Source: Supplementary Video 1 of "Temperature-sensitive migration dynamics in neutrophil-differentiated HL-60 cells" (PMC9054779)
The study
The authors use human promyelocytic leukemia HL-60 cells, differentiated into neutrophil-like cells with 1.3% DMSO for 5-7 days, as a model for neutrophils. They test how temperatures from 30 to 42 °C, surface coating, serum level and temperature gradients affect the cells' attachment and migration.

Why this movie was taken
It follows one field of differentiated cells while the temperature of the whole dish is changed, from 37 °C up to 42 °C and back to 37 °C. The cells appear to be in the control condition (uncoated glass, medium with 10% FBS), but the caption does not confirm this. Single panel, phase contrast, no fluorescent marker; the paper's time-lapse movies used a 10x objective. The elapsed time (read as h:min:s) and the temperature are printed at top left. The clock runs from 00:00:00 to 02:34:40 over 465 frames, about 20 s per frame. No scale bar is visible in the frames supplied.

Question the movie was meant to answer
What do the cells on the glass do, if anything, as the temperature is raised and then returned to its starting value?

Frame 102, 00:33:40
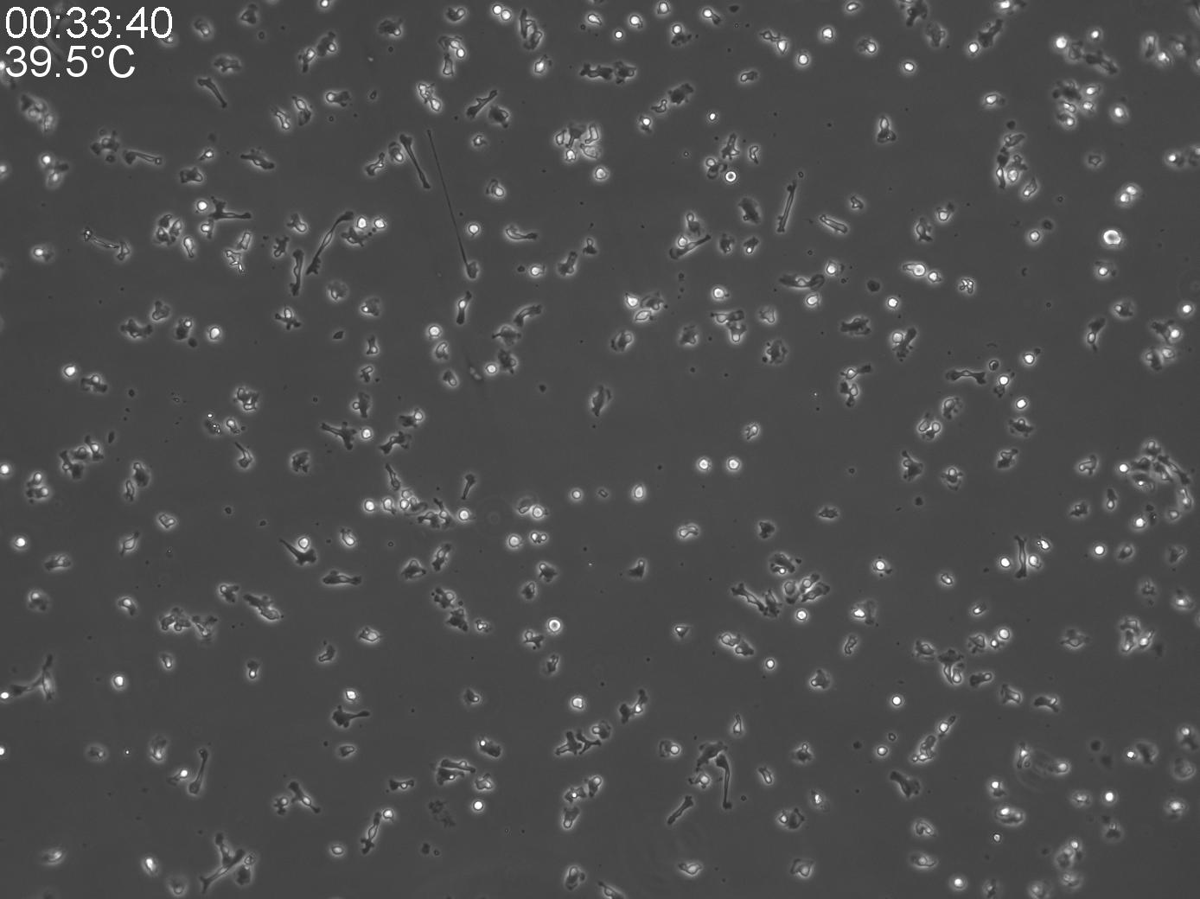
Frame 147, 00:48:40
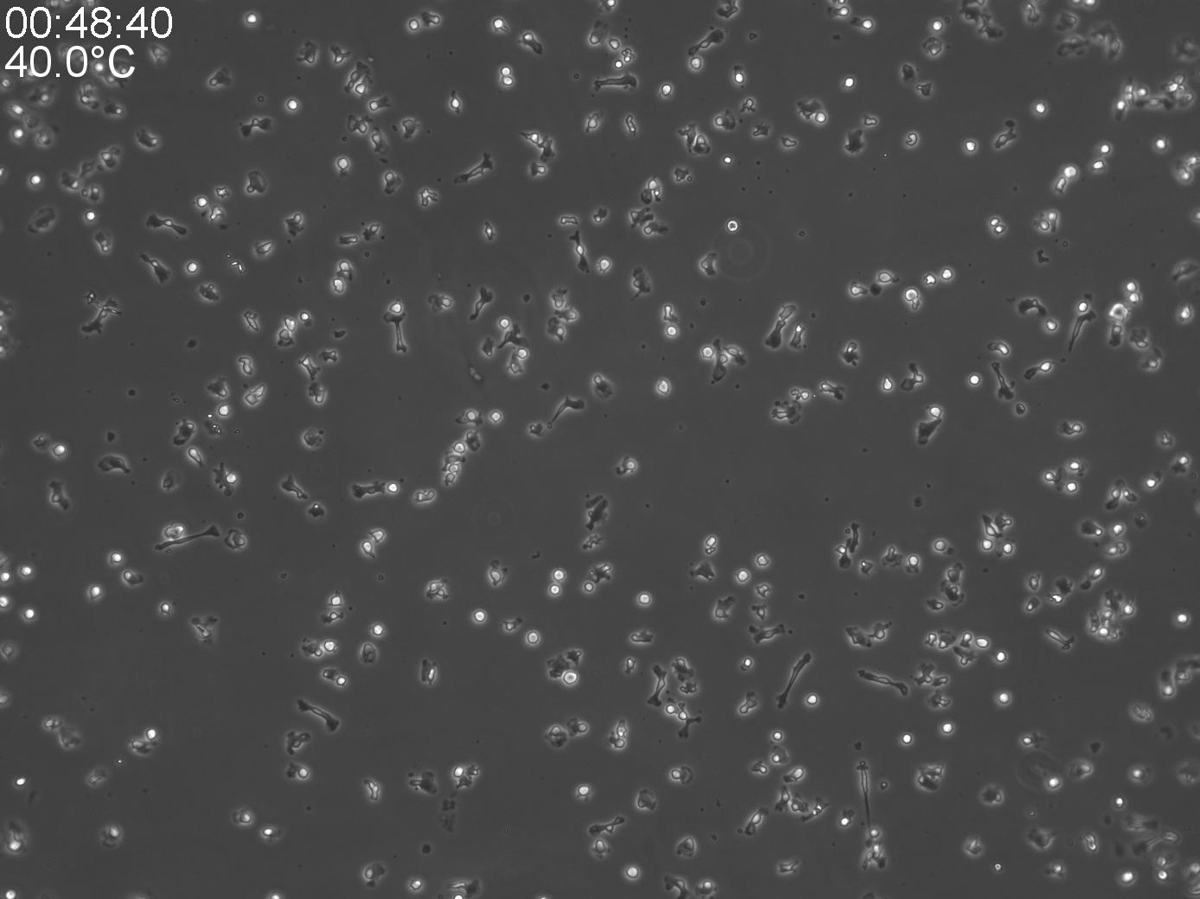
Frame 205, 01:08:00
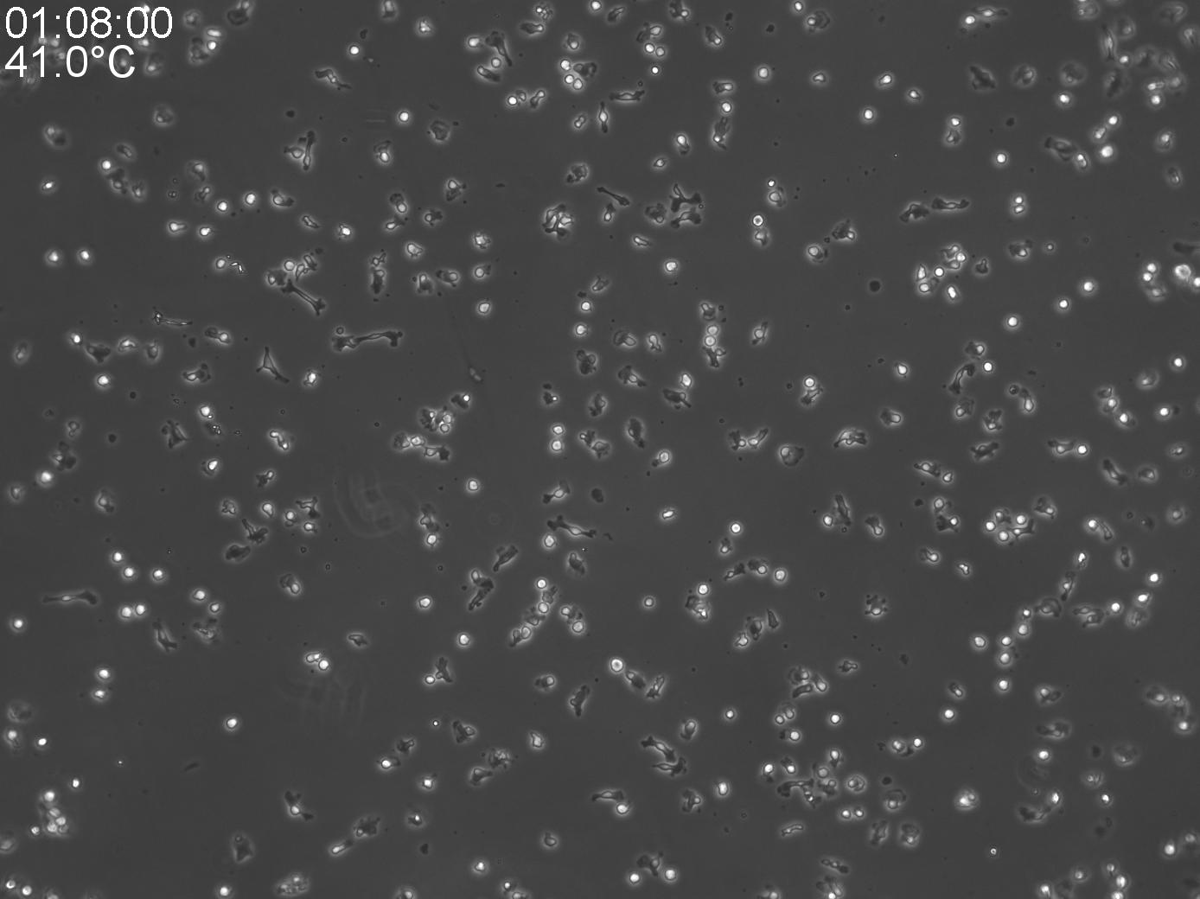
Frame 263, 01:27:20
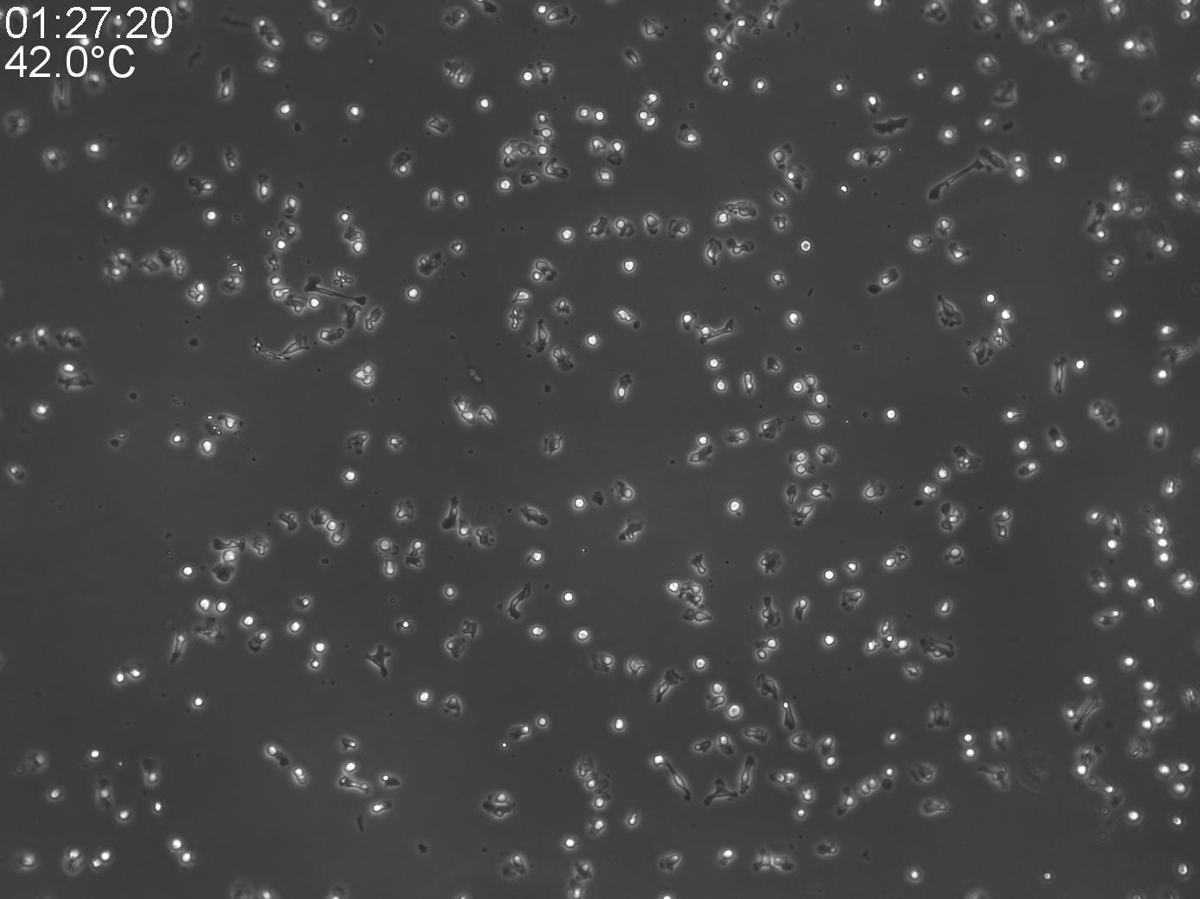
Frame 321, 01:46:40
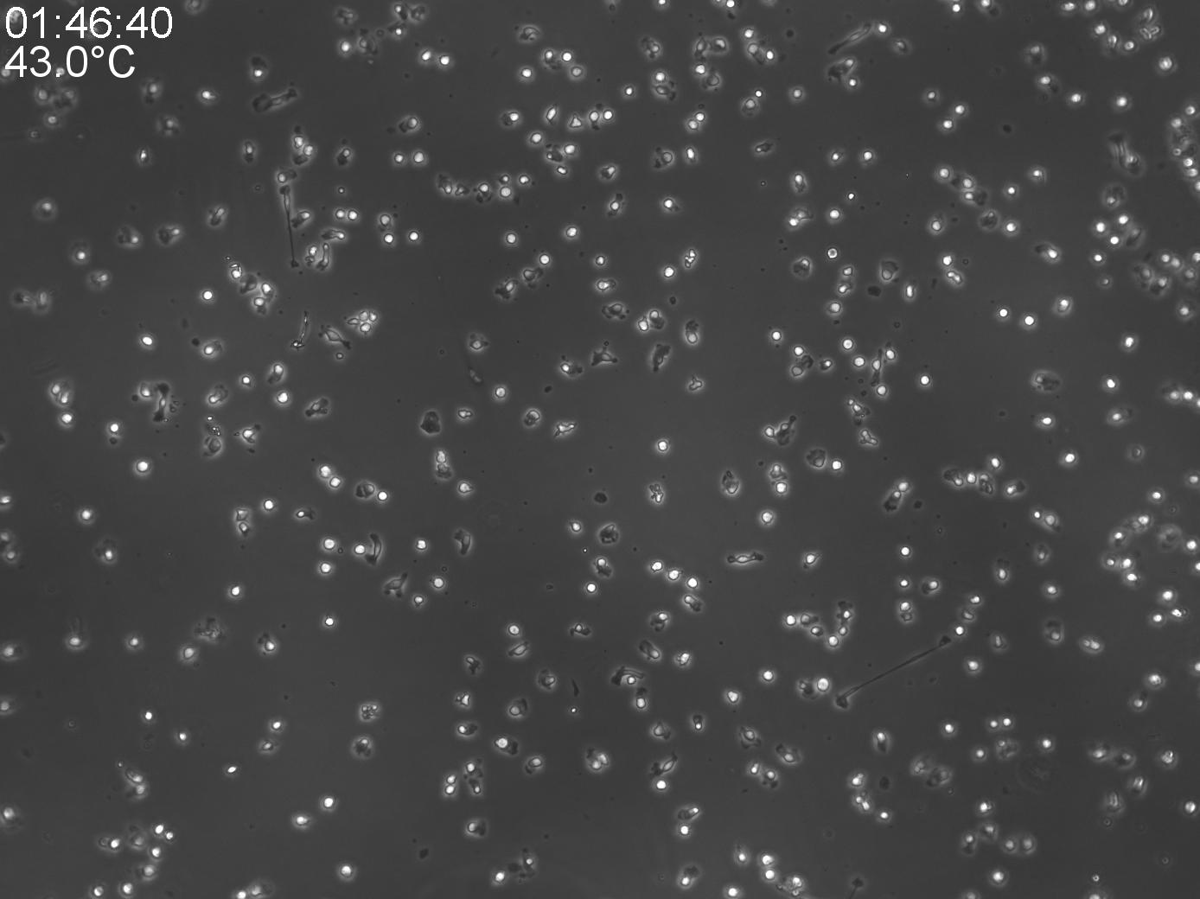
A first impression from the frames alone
Heat changes how many cells are attached well before it changes how fast attached cells crawl. Seen, from the notes: round cells rise from about 110 to about 200 by 41 °C while spread cells keep their 37 °C pace to about 41.5 °C. Steps shorten by only about a fifth late at 43 °C, when roughly seven cells in ten are round. Established: crawling depends on actin turnover, integrin grip and myosin contraction, so gradual weakening of any one would be expected to change speed across the population. Inference: each cell may behave like a two-state switch, spread and motile or round, and heat mainly shifts the switching odds. The fast single-cell transitions fit this: spreading takes under a minute and rounding a few minutes. The main rival is survivor bias, because cells that slow may round up and leave the motile class.

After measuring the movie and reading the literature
Heat detaches neutrophil-like cells without slowing the rest
In one movie of neutrophil-like cells warmed from 37 to 42.5 °C, more and more cells round up and drift with the fluid while those still on the glass crawl at about the same pace, but whether each cell flips like a switch or loosens by degrees could not be settled.

Neutrophil-like HL-60 cells on glass were warmed stepwise from 37 to 43 °C and cooled. The first reader saw attachment change well before crawling speed and proposed that each cell is a two-state switch.

What cannot be tested comes first: there is one movie, no constant-37 °C control and no measure of grip, so cause is open.

The observation holds. Strict flat cells fell from 173 to 107 per frame by 41 °C and 72 at the end of 43 °C; round cells rose from 59 to 123 and 208; both partly reversed. Round cells are loose: they move with a shared current, flat cells almost not at all. Pace of non-round cells, with drift removed, was 13.8, 13.2, 13.5, 13.5 and 14.1 px per minute from 37-38.5 to 42-42.5 °C. There is a dip at 39.5 °C, and at 43 °C well-flattened cells slow by about 14%, the flattest more. After cooling, pace stayed at 12.3 then 11.8 while attachment recovered; ageing or damage could explain that.

The switch is only partly supported. Shape scores have two peaks in 16 of 16 windows, and isolated cells can spread within a minute. But the attached peak slides from 1.59 to 0.48 and back to 1.20, and 12 of 14 strict rounding events began in cells already poorly spread. That does not prove graded loosening either: cells losing flatness numbered 55/97, 47/96, 72/120, 51/106 and 25/41 in successive blocks, only one nominally significant. My earlier reading of within-cell loss is withdrawn. Defocus, reported by the authors and seen in speck contrast, may add to the slide.

Switching odds rest on few events. By track, rounding was 0 of 76 before 39.5 °C, 10 of 213 in the ramp (p = 0.07), and 4 of 87 after cooling; re-spreading was 2 of 127 in the ramp and 8 of 92 after cooling (p = 0.02). Slower re-spreading in heat is thus better supported than faster rounding. Survivor bias is not excluded: no slowing was found inside cells, but long tracks are survivors.

The paper plots this ramp's round-cell count (Fig 1e), attachment (1c) and speed rising to 41 °C (1d), so the headline is largely published. Two-state adhesion kinetics (PMC3923115) and fast crawling with fewer adhesions (PMC10983970) are known elsewhere. What remains new is small: level pace within one ramp, and unequal recovery. A repeat with a 37 °C control, autofocus and interference reflection would decide.

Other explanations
1. Pure two-state switch (reader). For: two peaks; spreading often within 1-3 frames; no consistent within-cell flatness trend. Against: sliding attached peak, 12 of 14 roundings preceded by poor spreading, rounding 20-180 s, area not bimodal. About 0.2.
2. Graded loosening inside each cell. For: sliding peak, graded drift sharing. Against: sign tests null in all but one block. About 0.2 alone.
3. Survivor bias. For: cells about to round are less flat and moved 10-13 px/min before rounding against about 14 for the population. Against: within-cell speed shows no slowing during the ramp: slowing in 36/97, 51/96, 50/120, 47/106. Long tracks that never round are themselves survivors, so this cannot exclude it. About 0.2 as main cause of level pace.
4. Faster motor offset by weaker grip. For: at 41.5-42.5 °C less-flat cells are 6-16% faster than score-matched cells at 37-38.5, the flattest slower; part of the excess in the least flat is drift. Not separable.
5. Drift making poorly spread cells look fast. Tested: removing it changes the ramp values by at most 0.2 px, the recovery by 0.6. Rejected for the level pace.
6. Focus. Authors report heat defocus; speck contrast fell from 0.41 to about 0.29. May explain part of the slide; the slide reverses after frame 353 with speck contrast constant near 0.33.
7. Time or damage: likely for lower pace after cooling; no control.
8. Import of loose cells: objects rise at most about 15%; minor.

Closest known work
Nearest: PMC9054779 (source, opened): same movie; detachment with rising speed. Left as new: level pace within the ramp, pace staying lower while attachment recovers, poor spreading before 12 of 14 roundings.
PMC3923115 (opened, passages): COLO 205 adherent/suspended interconversion, dA/dt = -k1A + k2S, 7:3 equilibrium within 8 h. Same two-state idea; no heat, no crawling.
PMC10983970 (opened, passages): Dictyostelium with fewer paxillin adhesions crawls faster. Same point that adhesion can fall without slowing; genetic cause.
PMC10165398 (opened, passages): HeLa cells losing part of their adhesion go on to round over 15 min. Same partial-loss-then-rounding; enzyme, not heat.
PMC4802415, PMC4328143: abstracts only; other motility switches.

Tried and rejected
Switching rates from all tracks (672 and 646 events): rejected, because 3 of 6 spread->round events in the montage were round cells parting from a neighbour and others hovered at the threshold; the 79-event alignment shares this fault. Replaced by 14 + 10 strict isolated events, a small selected subset. Within-cell flatness loss, which mean slopes had suggested at 39-41 °C, failed sign tests except one uncorrected block and is withdrawn. Area bimodality not found. Drift as cause of level pace rejected. Literature searches gave no nearer heat-ramp study; older print literature was out of reach.

